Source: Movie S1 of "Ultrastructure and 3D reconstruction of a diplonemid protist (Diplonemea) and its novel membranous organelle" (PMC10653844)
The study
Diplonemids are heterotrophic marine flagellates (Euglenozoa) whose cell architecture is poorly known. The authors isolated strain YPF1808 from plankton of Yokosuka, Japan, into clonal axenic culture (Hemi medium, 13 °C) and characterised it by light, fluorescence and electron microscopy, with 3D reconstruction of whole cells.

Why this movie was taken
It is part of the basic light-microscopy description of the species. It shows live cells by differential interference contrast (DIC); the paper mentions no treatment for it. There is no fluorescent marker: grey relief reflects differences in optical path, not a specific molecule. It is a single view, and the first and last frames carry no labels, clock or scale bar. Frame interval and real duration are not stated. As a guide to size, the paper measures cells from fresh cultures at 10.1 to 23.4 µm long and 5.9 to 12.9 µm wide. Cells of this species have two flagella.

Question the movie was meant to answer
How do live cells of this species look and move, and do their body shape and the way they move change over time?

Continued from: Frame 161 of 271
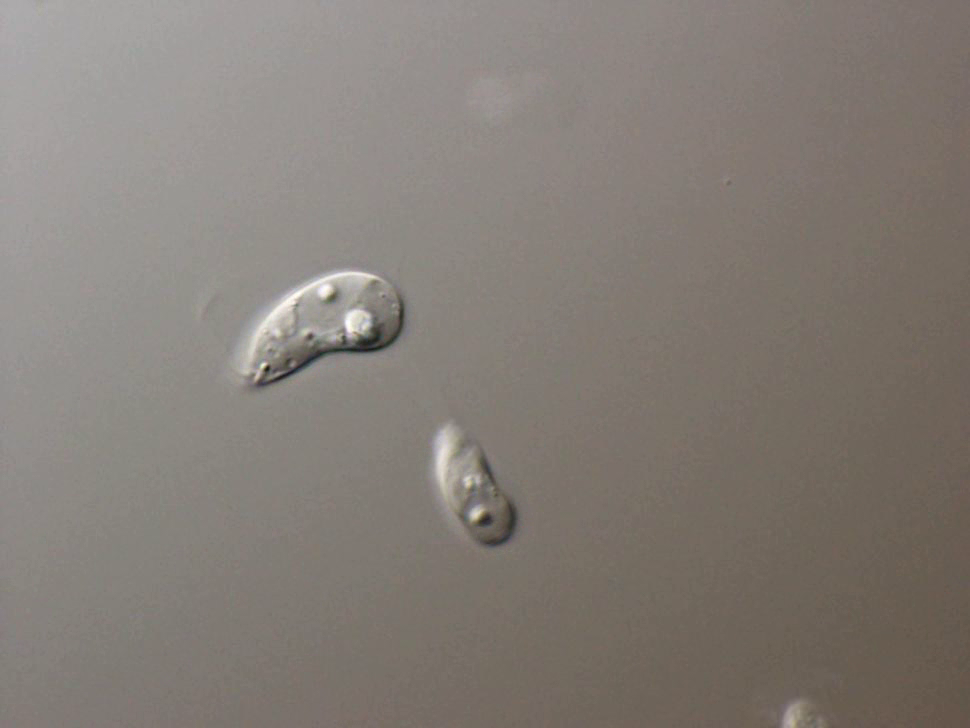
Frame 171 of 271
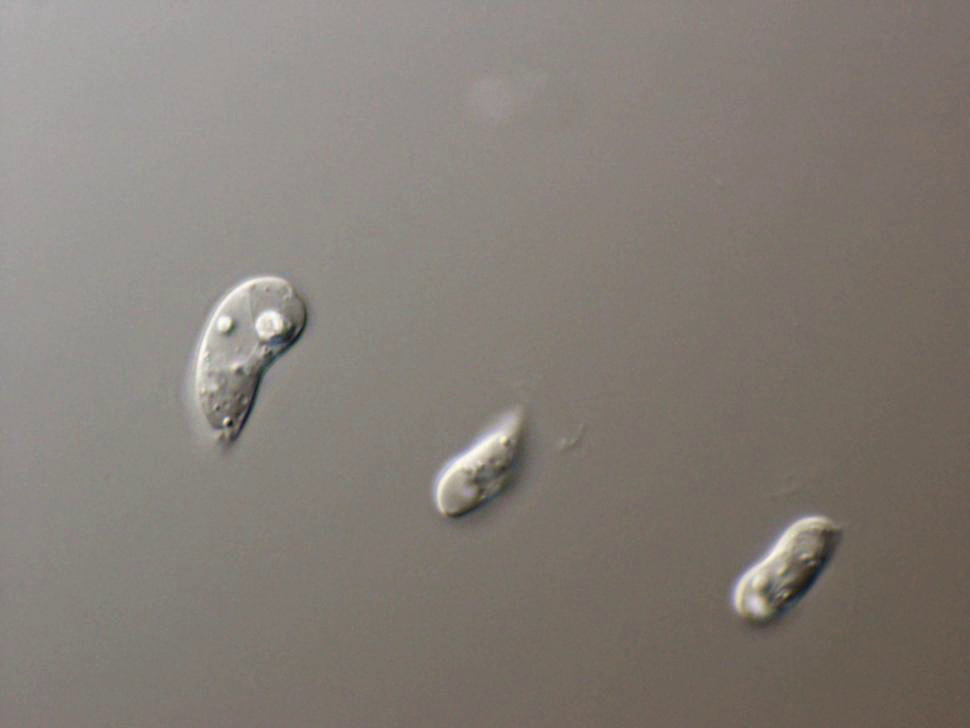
The second cell confirms the suspected second reversal: it moves about half a body length rear-first over a still background, then rises end-on and becomes round, with a ring-like boundary around one refractile body. It unrolls into a teardrop with its tip about 70° from the old heading, and swims forward about 60% of its length, flagella reaching ahead. Backing, tilting and setting off again resembles a reorientation manoeuvre, probably driven by altered flagellar beating. Rounding here looks mostly like tilt, though metaboly could contribute.

A third cell swims in blunt end first, with filaments ahead of it and a refractile body at its rear, then swings its front about 80° and ends curved, with a beaked tip. Flagella-led swimming and sharp turning thus recur in another individual.

The first cell curves about 40° more toward its concave side while advancing some 40% of its length. That side flattens and indents again as the turn continues, so steering again does not track bend depth. Its rear contents keep their arrangement.

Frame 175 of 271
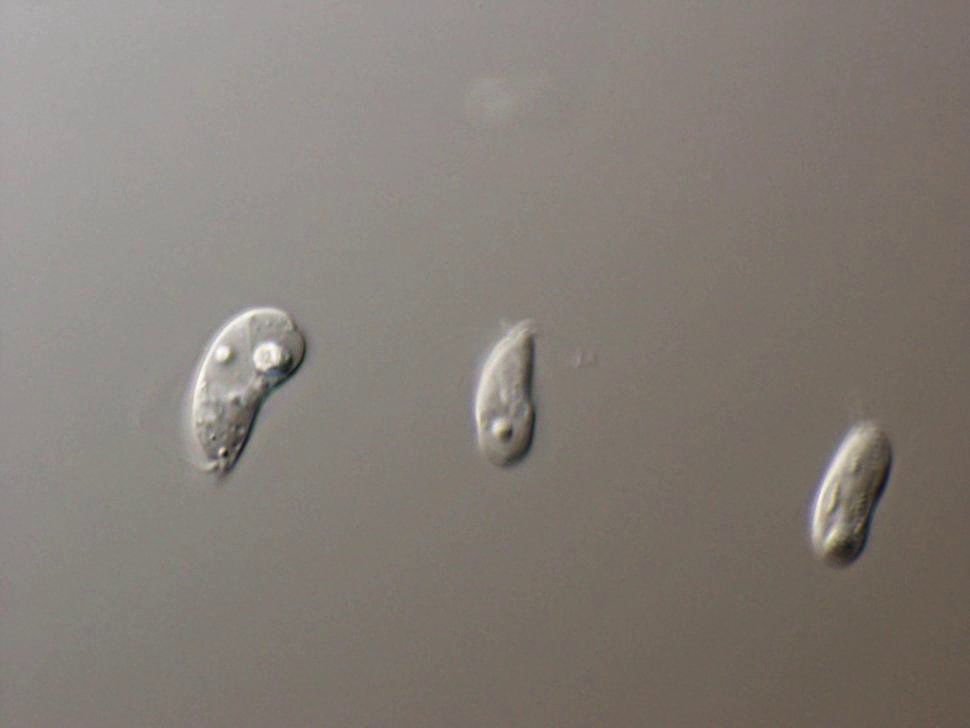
All three cells swim forward flagellar tip first, and the two smaller ones appear to roll while steering. The second cell advances about half its length and swings about 30°, changing from a slim teardrop to a broad flask and back to a narrow form as its refractile body shifts from one side of the rear toward the middle. A somewhat flattened body turning about its long axis would explain this, which strengthens the wobbling-path idea, though tilt and slight metaboly may add to it. The flask view shows a clear rear behind granular cytoplasm, so this cell shares the first cell's polarity. Fine filament segments keep pace beside its tip over a still background, so they are probably in-focus stretches of flagellum.

The third cell covers about 70% of its length. Its front rocks one way, then swings about 45° back; its curve and beak disappear, and its rear bodies change appearance, consistent with rolling.

The first cell advances only about a fifth of its length with nearly steady heading, so its gentle turn has paused.

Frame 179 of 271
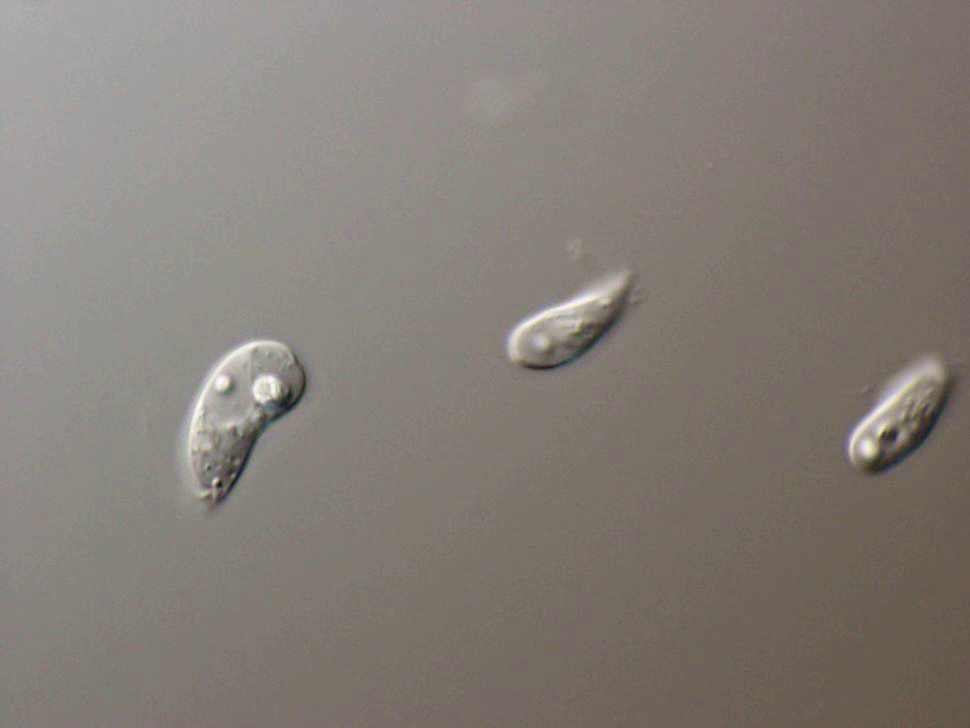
The two smaller cells swim forward and steer in similar ways, each covering about 65% of its length, and both seem to roll as they go. The second cell swings about 50° toward its indented side, with most of the turn coming early. Its body first arches into the turn; then its tip curves the other way while the heading steadies. Such a rapid flip of curvature suits a curved body rolling about its long axis, although active bending could contribute. The third cell arches the same way and swings about 40°, then rocks back roughly 20° as its front leaves focus. This back-and-forth adds support for a wobbling path. Filament segments, probably flagella, lie on the outer side of both turns, where asymmetric thrust could push the front around.

The first cell advances only about a fifth of its length with almost unchanged heading, shape and internal layout. Its pace, about 0.04 body lengths per frame, is what the second cell showed before its reversals, when that cell too stayed mostly in focus without obvious rolling; the second cell now makes about 0.15. The contrast between neighbours is therefore a switch between slow and fast movement within one individual, rather than a fixed difference between cells. The slow mode may be gliding near a surface and the fast one free swimming, but no surface is visible.

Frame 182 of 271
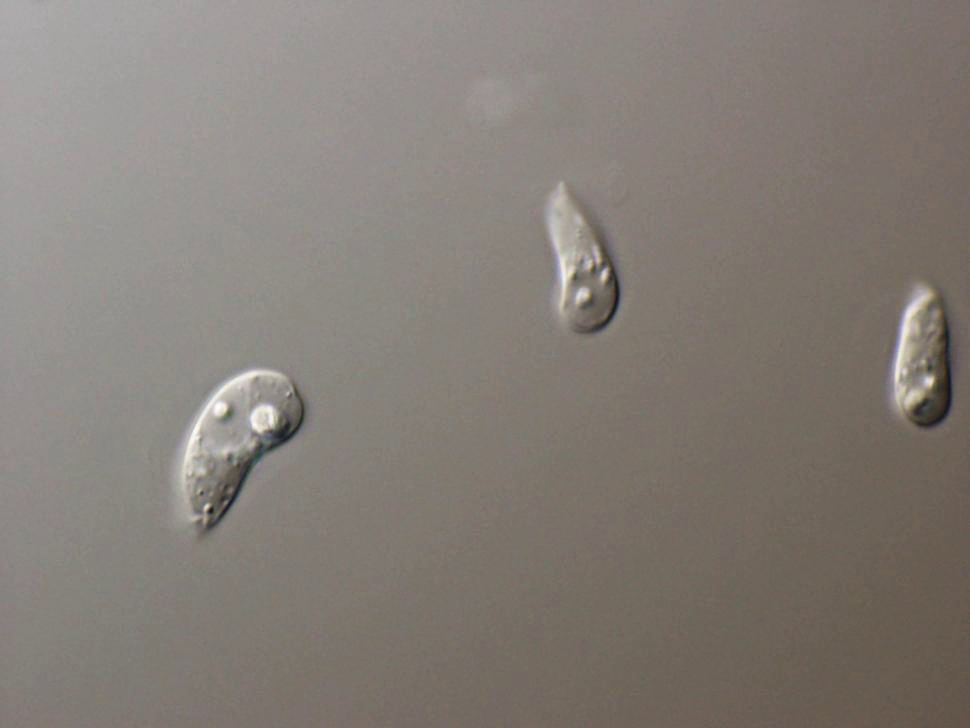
The two smaller cells make another sharp steering turn while still swimming tip first, and both roll as they do it. The second cell swings about 65–70° toward its indented side, fastest at first, while advancing about 40% of its length. Its front leaves focus mid-turn and returns as a slender, hooked beak, so the path dips in depth. Streaky relief along the body gives way to a granule arc bordering a clear rear with one refractile body; rolling into a new view explains this better than contents being rearranged.

The third cell travels about as far, rocks slightly away, then swings about 40° the same way. Its rear bodies change appearance, again consistent with rolling.

Filament segments now lie on the inner side of the second cell's turn, with fainter traces opposite. This weakens my idea that outer-side thrust drives turning; both flagella may contribute.

The first cell glides only about one-sixth of its length, with shape and heading nearly constant.

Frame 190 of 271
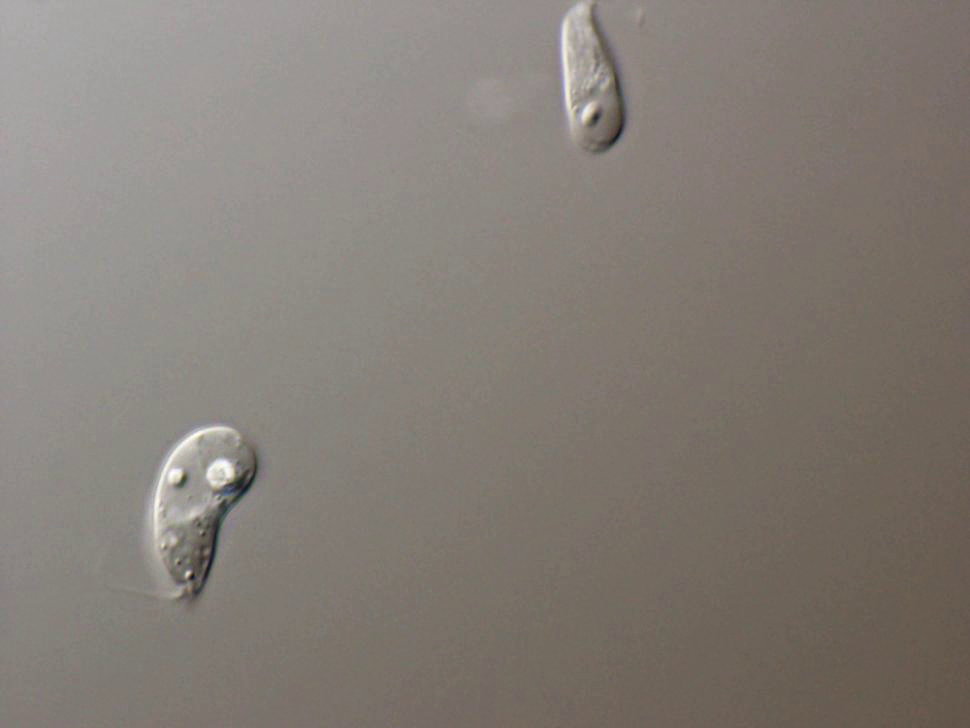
The second cell now gives the clearest evidence for helical swimming. Its front rocks about 50-60° toward one side and then back, ending near its original heading, while the body advances about 1.2 lengths. The views also repeat: a flask with a clear rear bordered by granules becomes a slim, streaky teardrop, and both return in the same order about seven frames later. A curved body rolling once per cycle explains this better than repeated reshaping. A filament segment near the tip, probably flagellum, crosses from one flank to the other and back with the cycle. So my earlier "sharp steering turns" in this cell were probably mostly phases of the helix, and the filament's side need not show which way thrust steers.

The third cell swings about 50° the opposite way from its last turn and swims out of view.

The first cell glides about 40% of its length, turning some 15° toward its concave side without rolling. A long flagellum now extends sideways from its tip on the convex side.

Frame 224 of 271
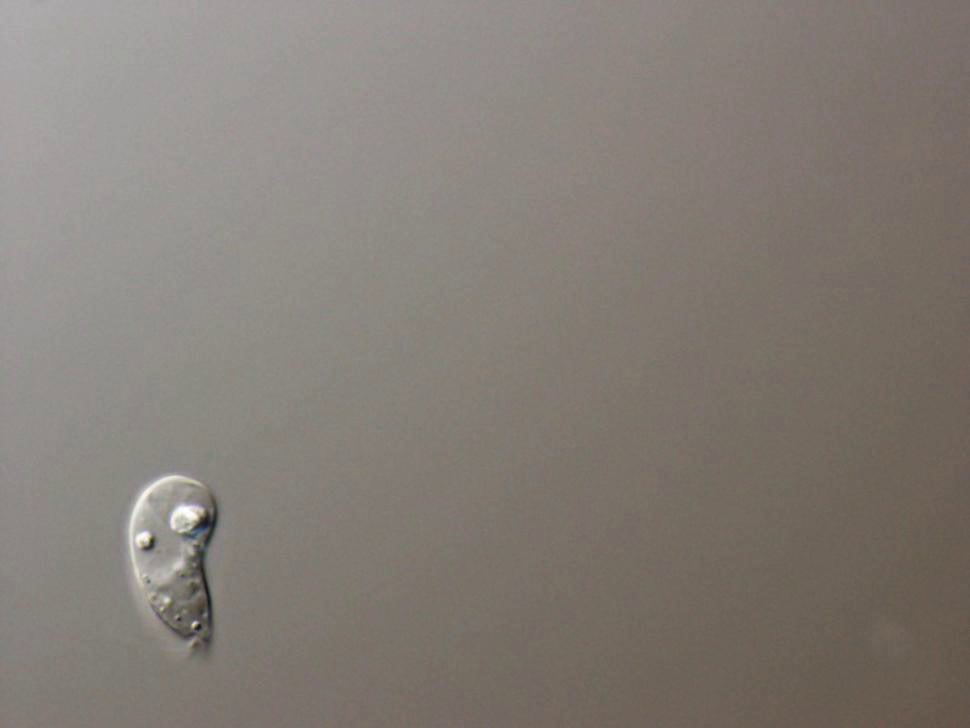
The first cell keeps up its smooth, tip-first travel, covering about 90% of its length over a nearly still background. The field is then moved, which carries it back and removes the other cell still in view, but it advances another 30% or so once the background is still again. Meanwhile it turns gradually, by about 25°, toward its concave side. Both refractile bodies rotate with it, so the whole cell reorients and the front is not merely bending.

It neither rolls nor folds, and it stays largely in focus. The second cell travelled the same way before its reversals, so this is probably a mode of movement rather than a trait of one cell. Feeding-stage *Diplonema* cells mostly glide along the bottom of the culture flask while flexing their flagella (PMC5845003), so slow gliding close to a surface could explain it, but I can't see a surface. Filaments at the tip come and go on the convex side, consistent with continued beating, and a small bias in that beat could produce the gentle turn.

Before the field moves, a cell at the edge, probably the second, swings its front sideways along the edge and almost leaves, then shows more of its rounded end again. That could be another brief reversal or a pivot, since its front is mostly out of view.

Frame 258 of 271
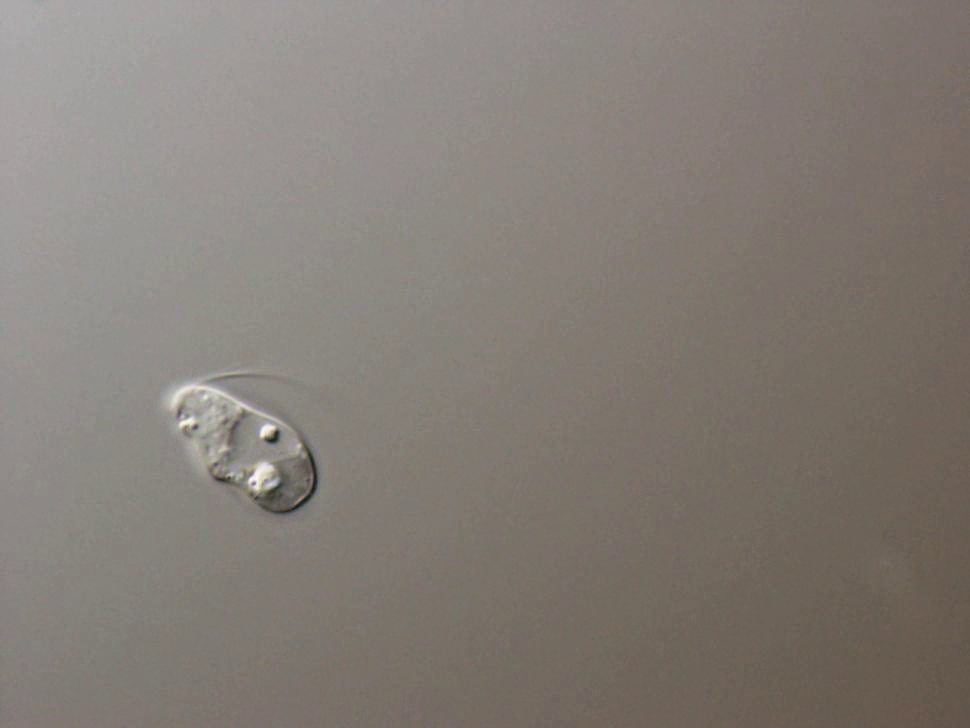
The first cell leaves smooth swimming for two quick turns toward its concave side, separated by another short run. Relative to a shifting background speck, it first advances about a fifth of its length, then swings nearly 90° in about five frames and some 50° more as the turn ends. It swims roughly 40% of its length on a steady heading, then pivots another 70°.

Both turns run in the same order. The concave side flattens as the swing starts, the front sweeps up to about 30° per frame while still tapered, and only as the fast sweep ends does it blunt and the formerly concave side push out into a granule-filled bulge. After the first turn the bulge flattens and the indentation returns. The refractile bodies keep their sides, so this is probably active metaboly rather than rolling. In these two turns the bulge comes too late to start the swing, so a change in flagellar beating or the early straightening of the body is a likelier trigger; the bulge may be a response to the turn or part of a slower shape change.

By the end, a long flagellum arcs from the tip back along the convex side, still a likely source of torque. The seam across the clear rear is visible again, consistent with adjoining vacuoles.

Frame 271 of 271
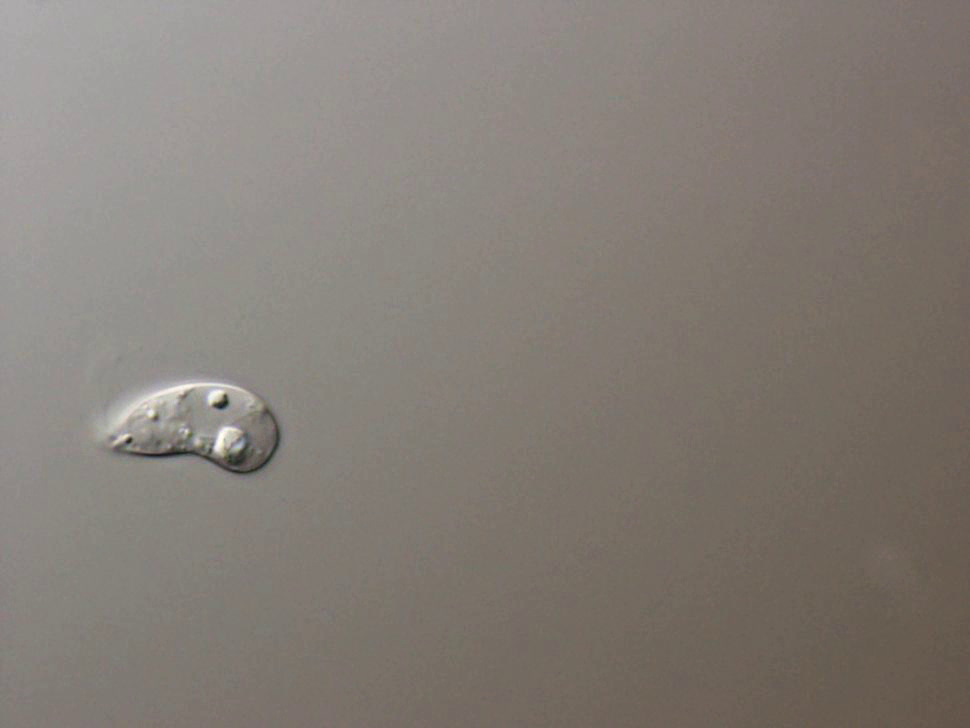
The first cell completes its last turn, reverses the shape change and resumes smooth swimming. Its tip swings about 45° toward the concave side, mostly early, while the line joining its refractile bodies rotates only about 25–30°. So part of this turn is whole-body rotation and part is bending of the front. The granule-filled bulge flattens as turning ends, and the blunt front becomes a tapered tip above a renewed indentation. The pliable cortex probably restores this form, by recoil or active sliding.

The cell then advances about 30% of its length on a steady heading, over an almost still background. Its flagellum, earlier swept back, now rises from the tip into a changing hook, consistent with continued beating.

The cell ends much as it began: a bent teardrop with granules in front and a clear, seamed rear. Its deformations were therefore reversible. Flagella probably drive swimming, while metaboly intermittently accompanies turning; this single view cannot show what triggers either.

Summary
*Lacrimia vacuolata* cells usually move with the narrow end in front, where the flagella emerge. Granules crowd this end, while the rear is clear, probably the large posterior vacuole known from this strain, and holds refractile bodies that may be celestite crystals (PMC9972996). Flagella probably provide thrust and torque; a pliable cortex, probably supported by microtubules, allows bending.

Early displacement (to about frame 10) was mostly movement of the field. The first cell then turned and spun, folding its front into a granule-filled bulge near frames 68 and 105 and unfolding by frames 90 and 119. It spun again without folding (119–136), then moved smoothly, curving gently (136–224). Two quick turns followed (224–258), each ending in a bulge, and by frame 271 it was a bent teardrop moving forward again.

The second cell at first moved slowly without obvious rolling, at about 0.05 body lengths per frame. It backed up around frames 140–148 and 160–164, and from the first reversal on it moved about three times faster, rolling along a probably helical path, clearest at 182–190. A third cell entered near frame 161, swam fast and tip first with sharp turns, and left by frame 190. The first cell's internal layout survived every deformation.

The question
Partly answered. Live cells are curved teardrops with a granular front and a clear rear (frames 10, 146, 182, 271). They move narrow end first, spin, roll and sometimes reverse (34, 136, 146, 190). Shape changes are reversible episodes: the first cell folds and recovers (68–119, 258–271). Movement changes too: the second cell switches from slow travel to fast, rolling swimming and keeps that pace at least until it reaches the edge of the view (139–190), while the first stays slow throughout. Bulging often accompanies turning, but in the last two turns it follows the fast swing, and frames 119–136 show a spin without it; forward movement needs no strong deformation.

The smaller cells' shape changes are mostly explained by rolling or tilting. Speeds in real units, the flagellar beat, and changes over culture age or feeding state cannot be judged from three cells without a time scale.

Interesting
First, the second cell backed up with its flagella reaching ahead, then set off on a new heading. This could be an avoidance or search response that reverses the beat, perhaps through calcium as in other flagellates. I am confident of the backing, but not of its cause. High-speed imaging with calcium chelation or a chemical gradient would test it.

Second, the first cell's granular front buckled repeatedly while its clear rear stayed smooth. Vacuolar turgor may stiffen the rear, or the cortex may differ along the body. I am fairly sure of the pattern and unsure of the mechanism. Osmotic shifts, microtubule drugs and regional electron microscopy could separate these.

Third, two modes of movement appear: slow, mostly in focus and without rolling (the first cell, and the second before frame 139), and fast with rolling (the second afterwards, and the third). Because one cell showed both, its size or vacuole load alone cannot explain them. Leaving a surface could: feeding-stage *Diplonema* cells glide on the flask bottom, while its starved swimming stage moves fast and rotates about its long axis (PMC5845003). A full stage change seems unlikely within a few frames. I am confident of the speed change, less so of the surface. Three-dimensional tracking of many cells, near and far from glass, would test it.

